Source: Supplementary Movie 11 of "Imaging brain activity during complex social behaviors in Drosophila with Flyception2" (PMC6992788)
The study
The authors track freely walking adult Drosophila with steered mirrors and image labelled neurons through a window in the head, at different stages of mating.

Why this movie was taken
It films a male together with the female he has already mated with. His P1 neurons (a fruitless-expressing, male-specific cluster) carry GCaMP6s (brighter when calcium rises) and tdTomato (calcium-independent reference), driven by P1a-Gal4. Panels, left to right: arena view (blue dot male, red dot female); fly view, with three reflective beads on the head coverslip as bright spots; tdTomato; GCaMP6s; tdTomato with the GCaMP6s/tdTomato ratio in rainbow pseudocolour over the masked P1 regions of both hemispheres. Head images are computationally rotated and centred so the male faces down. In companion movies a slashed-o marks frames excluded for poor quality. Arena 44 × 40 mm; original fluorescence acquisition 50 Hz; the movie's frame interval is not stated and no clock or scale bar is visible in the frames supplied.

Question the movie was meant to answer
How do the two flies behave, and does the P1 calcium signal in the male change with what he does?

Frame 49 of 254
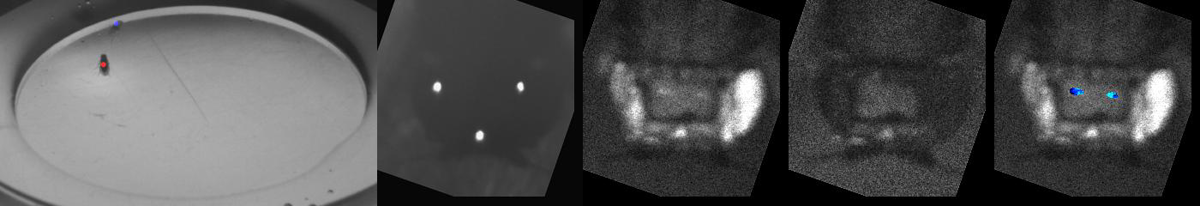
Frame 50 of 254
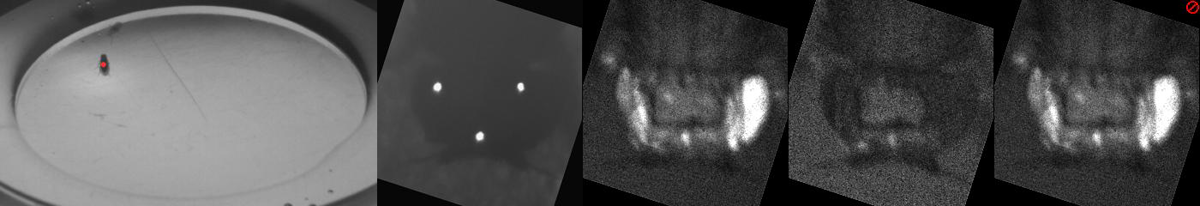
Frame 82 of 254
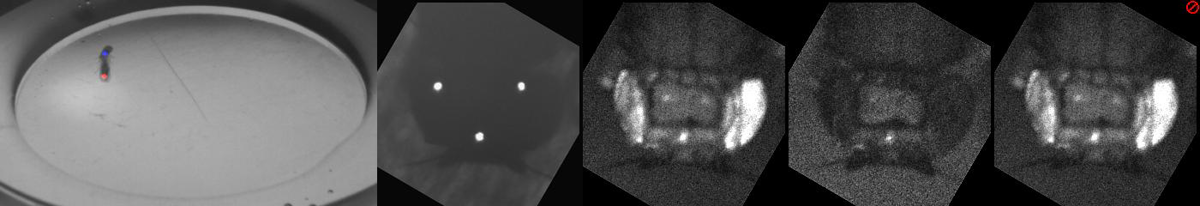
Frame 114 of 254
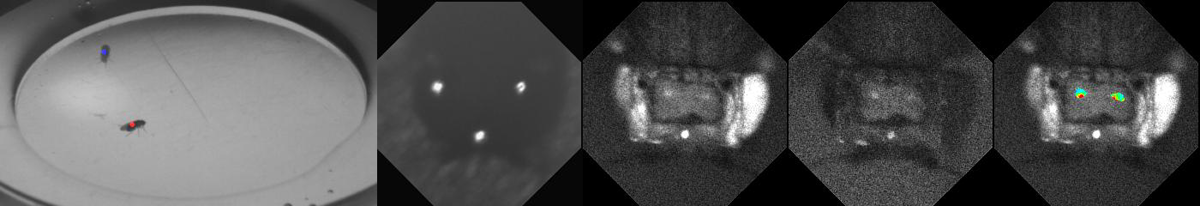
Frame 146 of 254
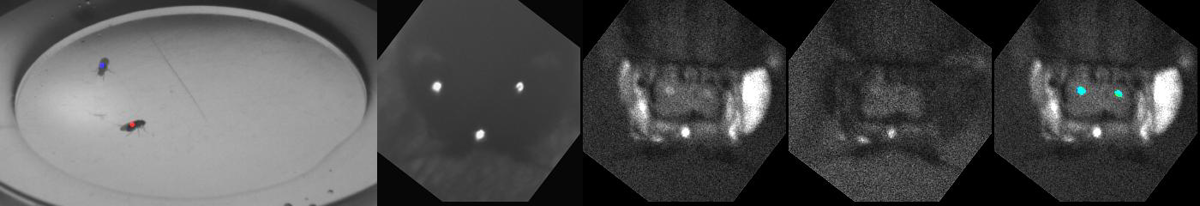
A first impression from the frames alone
P1 calcium rises in both hemispheres as the mated female leaps away, and keeps rising after she has gone. Seen: the ratio is low at 58-80, raised on both sides by 87, and still high at 102-116, when the female is several body lengths away. Discrete GCaMP6s spots appear over P1, and equally sharp views at 66-73 gave low ratios, so focus alone is a poor explanation. Known: P1 is driven by female contact pheromones and can outlast its input. Inference: the last contact, or her abrupt departure itself, starts P1 activity. Departure is not a standard P1 trigger, so the timing deserves a look at full frame rate.

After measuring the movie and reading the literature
Courtship neurons rise as a close encounter ends
In a male fly meeting the female he had already mated with, the P1 courtship neurons brightened on both sides around the moment she leapt away and stayed bright for about a second or more; the paper already plots such rises during separation, and whether her closeness or her leaving is the cause cannot be told from these movies.

What cannot be settled comes first. No movie separates touching the female from losing her, no GFP control contains an escape leap, and no foreleg tap is resolved. The cause of the P1 rise is therefore untested.

The rise itself is there, in one leap of one post-mating male. The flies stand head to head from about frame 58-64; she is airborne at 83-84 and down, far away, by 86, at 20 ms per frame. Between 64-77 and 96-116 GCaMP over P1 rises 45% on both sides and tdTomato 10-14%; the ratio gains 33% and 26%, against 2% in adjacent brain. Sharpness is matched. The largest 0.4 s step in the tracked-mask ratio is 0.178, against 0.082, 0.055 and 0.058 in the GFP, isolated and copulating movies. Fixed-region measures are weaker evidence: one gives a bigger step in GFP than here.

Does the rise start before she leaps? Forty-nine of 60 fits say so, but removing the blurred frames moves most estimates to 79-84, and at most 30% of the rise precedes the leap. The order is not resolved.

Other movies pull both ways. In Movie 12, the ratio is higher after each of three abrupt separations, making 4 of 4 with this movie. In the first, it had already climbed from 0.61 to 0.81 while she was close. In the second, it stayed near 0.75 until the leap and then jumped to about 0.9. In the third, it was flat during 0.4-0.5 s of closeness and rose modestly around separation. In Movie 9 the signal rises with no departure at all, though its ratio onset (0.37 and 0.73 s) comes partly before closest approach.

I favour, at about 65%, a delayed response to the close encounter that outlasts it, with departure falling on the rising phase. Departure as trigger or booster keeps about 25%: it fits all four separations, but every one also followed closeness by 0.3-0.6 s. Tethered work in which P1 responds to each tap (PMC11540906) and pheromone-neuron activation of P1 (PMC4695383) support the first reading.

The observation is not new. The text cites this movie for the return of P1 activity when the male approaches and contacts his mate, and Fig. 2c plots P1 rising and staying high while pairs separate to 8-16 mm. Figs 1-3, the movie descriptions and the Reporting Summary were opened; Supplementary Fig. 10 was not available. What is left is one question, whether her leap itself adds to P1 activity, which needs GFP leaps and touch without escape.

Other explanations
1. Her abrupt departure starts or boosts P1 (about 25%). For: post-separation rise in 4 of 4 separations over 2 movies; most of the Movie 11 rise follows the leap; near-step at the leap in Movie 12's second separation. Against: rise already under way in Movie 12's first encounter and present without departure in Movie 9; every separation follows close range by about 0.3-0.6 s, so a delayed response predicts the same.
2. Focus, motion or brightness artefact (about 6%). For: colour-sharpness correlation 0.48; both channels brighten; fixed-ROI steps in GFP are comparable or larger. The male steps forward and stops around separation. Against: matched sharpness, adjacent-brain ratio +2%, mask-ratio step over twice any control.
3. The male's own act or courtship drive (about 4%). Forward step at 79-82; no wing extension seen in frames viewed, but resolution is poor.

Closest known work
PMC6992788 (source, opened): same neurons, rise after minimum distance, persistence after separation, and post-mating return. Left over: alignment to her leap, which the text does not make. PMC11540906 (opened): tethered males, P1 activated each time the male taps a conspecific female; differs in being tethered, with no escape. PMC4695383 (opened): female-pheromone leg neurons activate P1; artificial stimulation. PMC11485238 (opened): states P1 is thought to be sustained by recurrent activity; no departure test. PMC4749567 (abstract only): P1 activation leaves a persistent state. My searches found no report of P1 driven by female departure; they cover openly licensed titles and abstracts only.

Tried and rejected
Changed from the first version: I withdraw that the rise starts before the leap (it shifts when blurred frames are dropped), and that only two separations in Movie 12 matter; the second of three had been missed and favours departure. Surround-subtracted fixed ROIs as specificity evidence across movies: fail in the GFP control, probably because fixed masks smear with motion (inference). Movie 9 as a clean latency measure: ratio and colour onsets disagree. Focus as sole cause: sharpness matched. Resolving a tap in fly view: failed. Isolated male: one outlier frame reaches about 120 in colour on one side, not a sustained rise.

